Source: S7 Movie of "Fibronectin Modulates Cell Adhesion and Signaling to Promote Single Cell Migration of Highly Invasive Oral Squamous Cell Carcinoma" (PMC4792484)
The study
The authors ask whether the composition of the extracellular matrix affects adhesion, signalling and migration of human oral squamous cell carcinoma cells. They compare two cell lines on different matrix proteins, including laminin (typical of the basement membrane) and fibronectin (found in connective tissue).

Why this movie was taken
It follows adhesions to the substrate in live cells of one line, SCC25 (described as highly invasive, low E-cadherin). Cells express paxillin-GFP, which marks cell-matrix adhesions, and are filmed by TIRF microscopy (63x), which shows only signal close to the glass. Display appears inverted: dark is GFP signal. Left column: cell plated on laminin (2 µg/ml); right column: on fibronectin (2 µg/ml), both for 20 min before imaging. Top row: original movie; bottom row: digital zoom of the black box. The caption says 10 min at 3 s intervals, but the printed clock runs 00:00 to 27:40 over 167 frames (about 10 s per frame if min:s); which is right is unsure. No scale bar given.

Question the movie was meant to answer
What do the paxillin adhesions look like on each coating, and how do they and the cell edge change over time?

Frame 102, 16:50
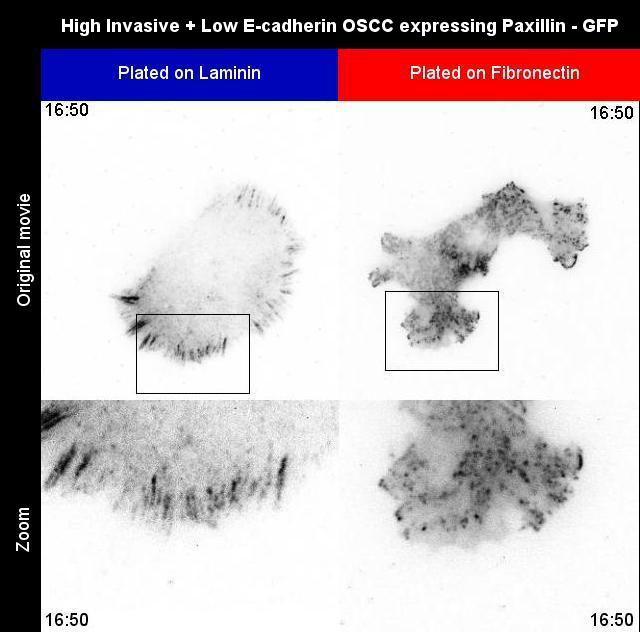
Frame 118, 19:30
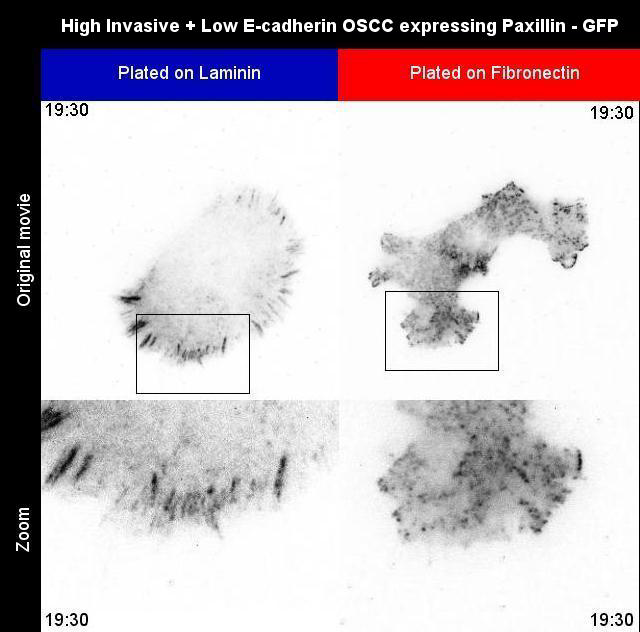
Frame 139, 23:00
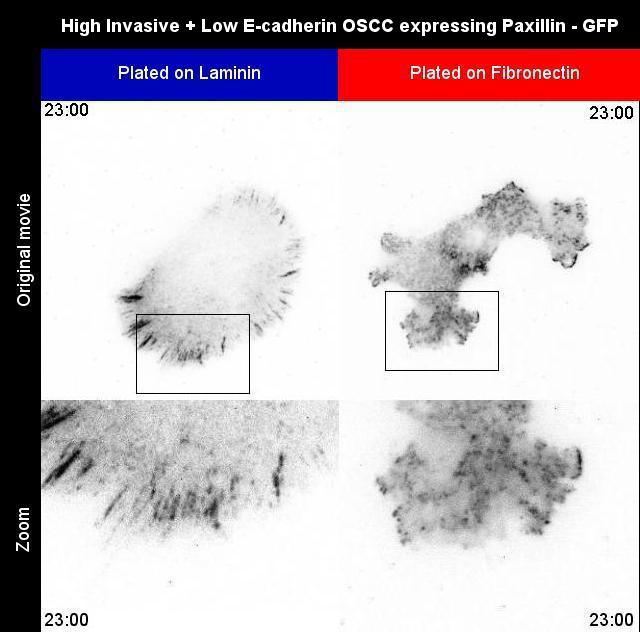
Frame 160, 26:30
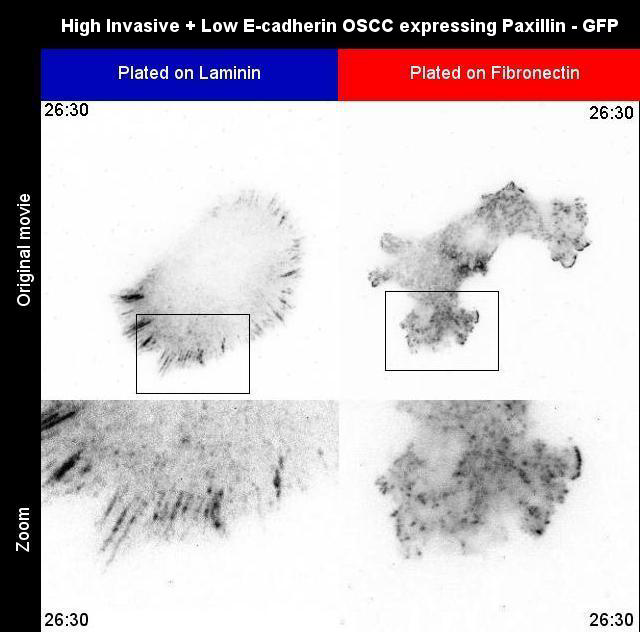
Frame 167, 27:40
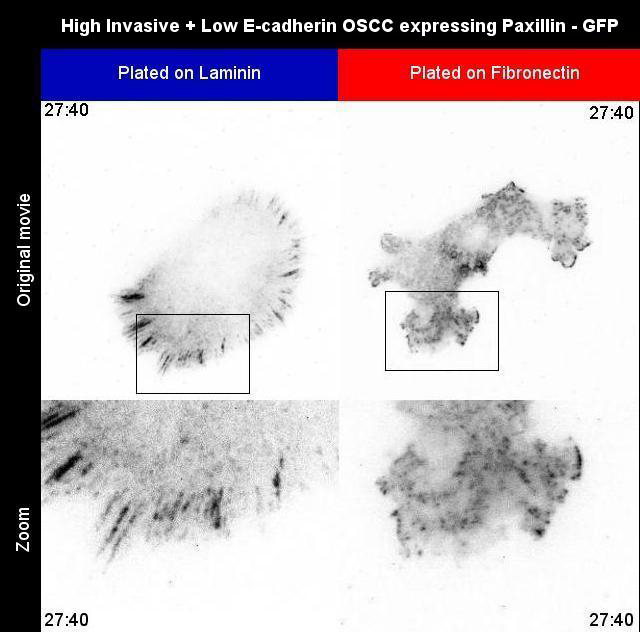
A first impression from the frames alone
Thin paxillin lines reach beyond the cell edge first, and the edge then fills in around them as they thicken. Seen: around 19:30-20:40 a faint, thin oblique line crosses the former edge where there was no strong streak before. By about 21:20-22:50 it is denser, and by 24:30-26:30 several parallel lines stand there with fainter signal between them. The notes put membrane first and adhesions behind it; in this stretch the linear structure seems to lead or arrive together with the edge. Known: in other cells, filopodia or embedded actin microspikes can seed and orient adhesions that mature once the lamellipodium passes. Inference: on laminin these cells may lay down adhesions along pre-existing spikes, which would explain why they are long and radial from the start. This was not obvious in the fibronectin lobe. A thin leading membrane too dim to see in TIRF is the main alternative.

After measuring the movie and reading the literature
Thin adhesion lines show beyond the visible edge
In one mouth-cancer cell on laminin, two of three thin lines of an adhesion protein become visible beyond the cell's visible edge before the gaps beside them fill in, but once brightness is allowed for there is no consistent sign that the lines arrive first.

The deciding test came out against the simple claim. When each position is scaled to its own final brightness, the lines do not consistently arrive before the gaps beside them. What follows is limited to three lines in one protrusion of one cell.

The cell, spreading on laminin, pushes out a lobe late in the movie, and three narrow parallel paxillin lines form there and become streaks. In the outer part two of the three, B and C, become visible at a fixed level 10-20 frames before the gaps, standing about tenfold above the cell-free null. The third does not lead there, and B stops leading at its outermost part. At the lowest usable level the gap between B and C appears with them, though blur could explain that. Brighter structures cross any level first, so visibility is not order.

On one of the three lines, a faint spot near its future end is present from frames 81-90, when the visible edge was far back. It could be a landed filopodium tip. A refocus just before, possible debris, and an axis drawn to end there all weaken it.

Nearer the cell the order is reversed: a broad dim signal covers lines and gaps by about frames 102-107, and line B rises out of it around frame 119. Line C shows no ridge there until after frame 140. Later, lines and gaps brighten together.

A thin protrusion with spike-like bundles that gather paxillin fits these facts, but so does a dim sheet going first. Without an actin or membrane marker the movie cannot separate them. Whether spikes seed adhesions is untested.

Nothing supports a laminin-specific effect: there is one cell per coating, edge-projection counts reverse with threshold, poly-L-lysine lies under laminin only, and the authors' actin images show spiky margins on both coatings. The other movie opened has no adhesion marker.

The source passages and figures examined (Figs 2, 4, 6 and S1) report adhesion length, area and speed, not the order of line and edge. The nearest opened paper describes filopodial shaft adhesions elongating, being overrun by the lamellipodium and widening, and cites similar keratinocyte and fish fibroblast work. Early elongated adhesions on laminin are also known. At most this is one possible further instance of a known behaviour.

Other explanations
1. A sheet too dim or too far from the glass for TIRF goes first, with adhesions brightening within it. Seen for: inner dim signal about 12-17 frames before line B; equal half-times of lines and gaps. Against: outside gaps near background while outer lines stand out; far spot. About 45 percent.
2. Lines and gaps arrive together, the apparent lead being only a brightness threshold effect with blur. For: a check. Against: line-to-gap ratio on C at v48-60 rises from 1.3 at frame 125 to 2.6 at 130. About 10 percent; it overlaps with rival 1.
3. Retraction fibres or reoccupied tracks. Against: no detectable signal there in frames 1-80. About 2 percent.
4. Artefact of focus, drift, scaling or compression. Focus changes around frames 55-80 and the zoom is interpolated. Against for the lines: persistence over 40 frames and about tenfold null contrast. About 3 percent for the lines; for the far spot, debris or refocusing about 25 percent.
5. Laminin-specific template: not supported. Counts of narrow edge projections in 20 sampled windows depend on threshold: 55 laminin against 117 fibronectin at level 6, 90 against 11 at level 12. The cells differ in brightness, there is one cell per coating, and poly-L-lysine underlies the laminin only.

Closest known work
Nearest: PMC4167701 (opened). Filopodia shaft adhesions of rat fibroblasts on fibronectin elongate, are overrun by the lamellipodium and widen once it pauses; its introduction cites the same in keratinocytes (Schafer 2009) and, by paxillin, fish fibroblasts. Same: line, edge and thickening sequence proposed here. Differs: beta3 integrin, fibronectin, a traceable edge. Left as new: only that a similar-looking sequence may occur in one oral carcinoma cell on laminin.

PMC3817791 (opened): Rac1-null fibroblasts spread by filopodia with veils between them, adhesions forming at filopodia bases. Differs: no Rac.

PMC3391238 (opened): on laminin, paxillin adhesions in CHO.B2 cells are highly elongated from very early time points, also over poly-L-lysine, with retrograde flux. Differs: passages read do not attribute the shape to spikes.

PMC2910478 (opened): paxillin at stationary, not lateral, filopodia of B16F1 cells.

PMC5651867 (abstract only): adhesion proteins gather at the edge before myosin-X filopodia form.

Schafer 2009 and Nemethova 2008 known only as citations; searches did not return them.

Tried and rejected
The first version of this report claimed that lines lead by 10-20 frames in the outer part; brightness-scaled arrival does not support a true lead, so this is narrowed to visibility at fixed levels. Longitudinal kymographs alone were ambiguous because lines shift sideways. A pre-existing shaft of line C before frame 120 was not reliably found: contrast 0.2-1.0 in frames 81-120 against nulls up to 0.5. A wave of brightening along B was not seen. Counting edge projections to compare coatings gave opposite answers at two thresholds and was rejected. Retrograde flux was not measured. No speeds in micrometres: scale and frame interval are uncertain.

